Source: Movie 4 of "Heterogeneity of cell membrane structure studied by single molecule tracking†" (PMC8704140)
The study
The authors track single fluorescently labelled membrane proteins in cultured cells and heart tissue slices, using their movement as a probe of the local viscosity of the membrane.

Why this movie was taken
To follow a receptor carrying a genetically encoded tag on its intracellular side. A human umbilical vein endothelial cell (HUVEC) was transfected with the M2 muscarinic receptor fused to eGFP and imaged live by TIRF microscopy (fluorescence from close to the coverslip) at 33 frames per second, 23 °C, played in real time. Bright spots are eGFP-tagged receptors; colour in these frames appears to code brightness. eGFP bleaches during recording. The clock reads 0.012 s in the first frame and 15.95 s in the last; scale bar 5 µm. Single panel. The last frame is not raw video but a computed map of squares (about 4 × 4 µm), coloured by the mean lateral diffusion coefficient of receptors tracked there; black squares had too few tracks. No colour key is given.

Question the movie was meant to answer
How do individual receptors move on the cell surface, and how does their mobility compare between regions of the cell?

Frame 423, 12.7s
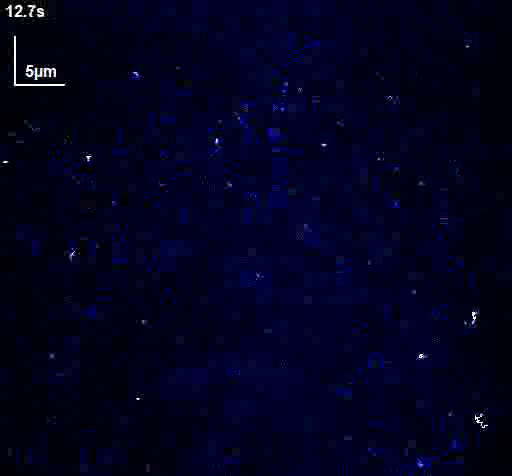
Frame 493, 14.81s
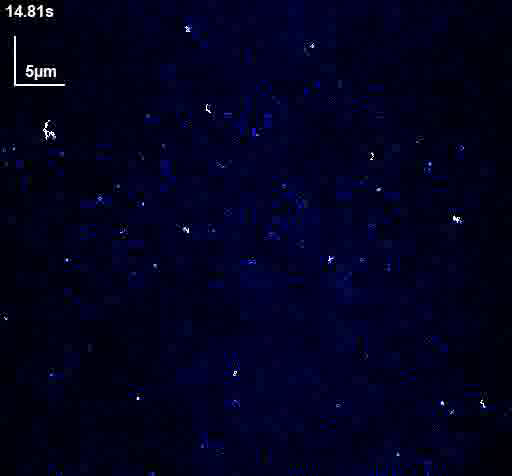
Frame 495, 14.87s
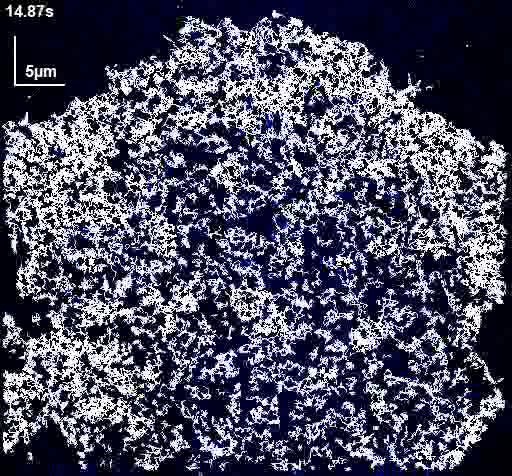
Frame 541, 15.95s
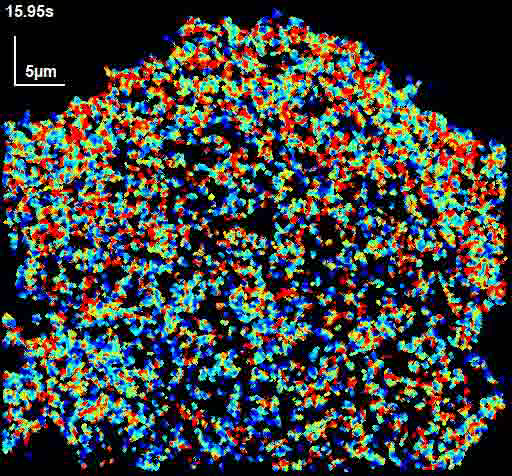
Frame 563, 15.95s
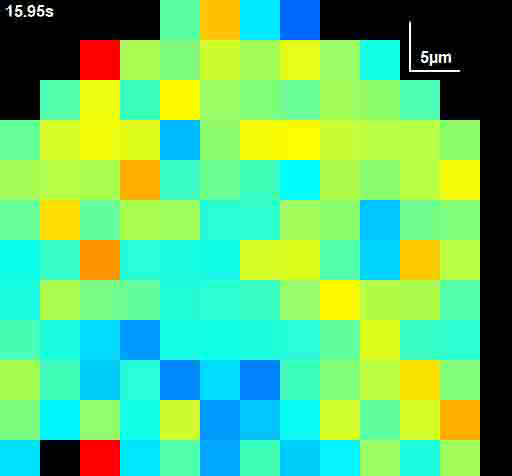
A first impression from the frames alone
Receptor-rich membrane maps as faster, the reverse of simple crowding. Seen: upper and right zones lean toward the presumed fast end and a lower-interior group toward the slow end, while the upper and side zones began richer in receptors. Known: protein crowding usually slows diffusion. Inference: either a real difference, such as a denser cortex or membrane lifting in the lower interior, or mislinking that inflates mobility where spots were dense. Sparse isolated receptors measured in the notes differ little by region, favouring caution.

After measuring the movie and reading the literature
Receptors drift slower under the lower cell interior
In this one endothelial cell, receptors in the denser upper zone move faster than those in the sparser lower interior, and tracking errors do not explain all of it; the paper already reports the slow zone, but not that it is also the sparser one.

In one HUVEC (1 of 1), M2 receptors are slower under the lower interior than in the upper membrane, and the faster membrane is also the richer in receptors. Decoded square by square, the final map gives 0.388 for the lower interior (27 squares) against 0.518 for the upper zone (57) and 0.526 for the lower right (24); the published key confirms red is fast. The map is spatially clustered (Moran's I 0.22), unlike the authors' uniform simulation (-0.02). Speed correlates modestly with starting density (rho 0.38).

The main doubt came out partly against a purely biological reading. Among segments isolated throughout, the upper-lower contrast falls to about half, from 0.062 to 0.033 um2/s (95% 0.012-0.056), late-frame intervals overlap, and the right side is no longer reliably faster. A simulated true gradient did not shrink like this. So some of the mapped contrast may be measurement.

It is probably not all of it. My retracking gave 0.161 lower interior, 0.202 right and 0.218 upper. After bleaching the upper zone, now far sparser than the lower interior had been, stayed faster (0.198 v 0.165 early lower, 0.152 late lower). Displacements begun from isolated spots also differed (0.264 v 0.173). Simulations with one diffusion coefficient and the observed density showed no such gradient, even with 30% spurious detections (0.194 lower v 0.191 upper), while a planted gradient was recovered (0.155 v 0.211). A methods paper finds that dense linking errors lower, not raise, estimated diffusion (PMC5907143).

Cause is untested. Receptors moved faster on apical than on basal macrophage membrane (PMC7652837), so adhesion below, or dorsal membrane entering the field at the thin edge, are both plausible; topography can also alter apparent diffusion (PMC7443568). Dimmer upper spots are faster while lower ones are not, which fits dorsal membrane but also motion blur or noise. Density itself is an unlikely driver: at matched density, right-side squares still exceed the lower interior (0.535, n=12, v 0.369, n=15). Tagged receptors at about one per square micrometre are also too sparse to crowd a membrane (established knowledge), so 'the reverse of crowding' is not a real puzzle.

The core is already published. The paper says the lower-left region was significantly slower and Fig. S4A plots the two zones at 0.208 and 0.111; I did not reproduce a value as low as 0.111 in an approximate box (0.172). New here are only the density association in this one cell and the tracking-error controls. The association was not tested in the other movies.

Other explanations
1) Mislinking or spurious spots create the whole contrast: about 0.15. For: the isolation results above; loose linking inflates D most at the top (late, iso 0: 0.371 v 0.224; iso 12: 0.264 v 0.173); within a square D rises 0.0021 um2/s per neighbour, under a fifth of the between-square slope of 0.0116. Against: uniform-D simulations, with and without 30% spurious detections, give none; PMC5907143 finds dense linking errors underestimate D, the wrong direction. As a partial contributor: about 0.6. 2) Sampling noise: <0.02. 3) Dim or noise detections as main cause: about 0.1; upper spots are dimmer early (50.2 v 57.5) but the brightest quartile still gives 0.157 v 0.194. 4) Ventral membrane held back by adhesion or cortex below: about 0.4, untested. 5) Dorsal membrane in the TIRF field at the thin edge, or folding in the interior: about 0.3, untested. PMC7652837 measured faster apical than basal diffusion, which makes 4 and 5 plausible. Dimmer upper spots are faster (0.241 v 0.194) but lower ones are not (0.152 v 0.157), which fits 5, motion blur or noise. 6) Density itself speeding diffusion: about 0.03. Probabilities of 4-6 are for the cause of whatever difference is real.

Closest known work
Nearest, opened: PMC8704140 (source): same cell, same slow zone plotted and called significant; left over is the link with density and a tracking-error control. Opened: PMC7652837: TLR2 and CD14 faster on apical than basal macrophage membrane (RICS 0.12 v 0.04; 0.18 v 0.10), attributed to adhesion; differs in cell, receptor and comparing membranes rather than zones. Opened: PMC7443568: DiI in HT29 apical membrane faster above the nucleus than the cytoplasm, ascribed to topography; differs in probe and method. Opened: PMC5907143: linking errors at high density underestimate D; a method paper. Abstract only: PMC7662714 (lipid mobility at focal adhesions), PMC3605596 (M2 receptors by TIRF in cardiac cells).

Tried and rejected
An earlier reading that whole-segment isolation erased the upper-lower difference (0.131 v 0.140 at 12-16 px) was partly caused by static debris outside the cell (45 upper segments, mean D 0.003); inside the cell at >=12 px it is 0.127 [0.107-0.147] v 0.172 [0.142-0.204], n=173 and 58. My guess that selection for slow molecules explained the shrinkage is not supported: the planted gradient keeps its contrast. Isolated-only squares v paper map: rho 0.17, n=25. Simulations crashed at a check and a script failed at; both were rerun at a check. The simulations model linking, merging and spurious spots at a single spot density, not video compression. Not possible here: actin disruption, an inert lipid probe, a second HUVEC.

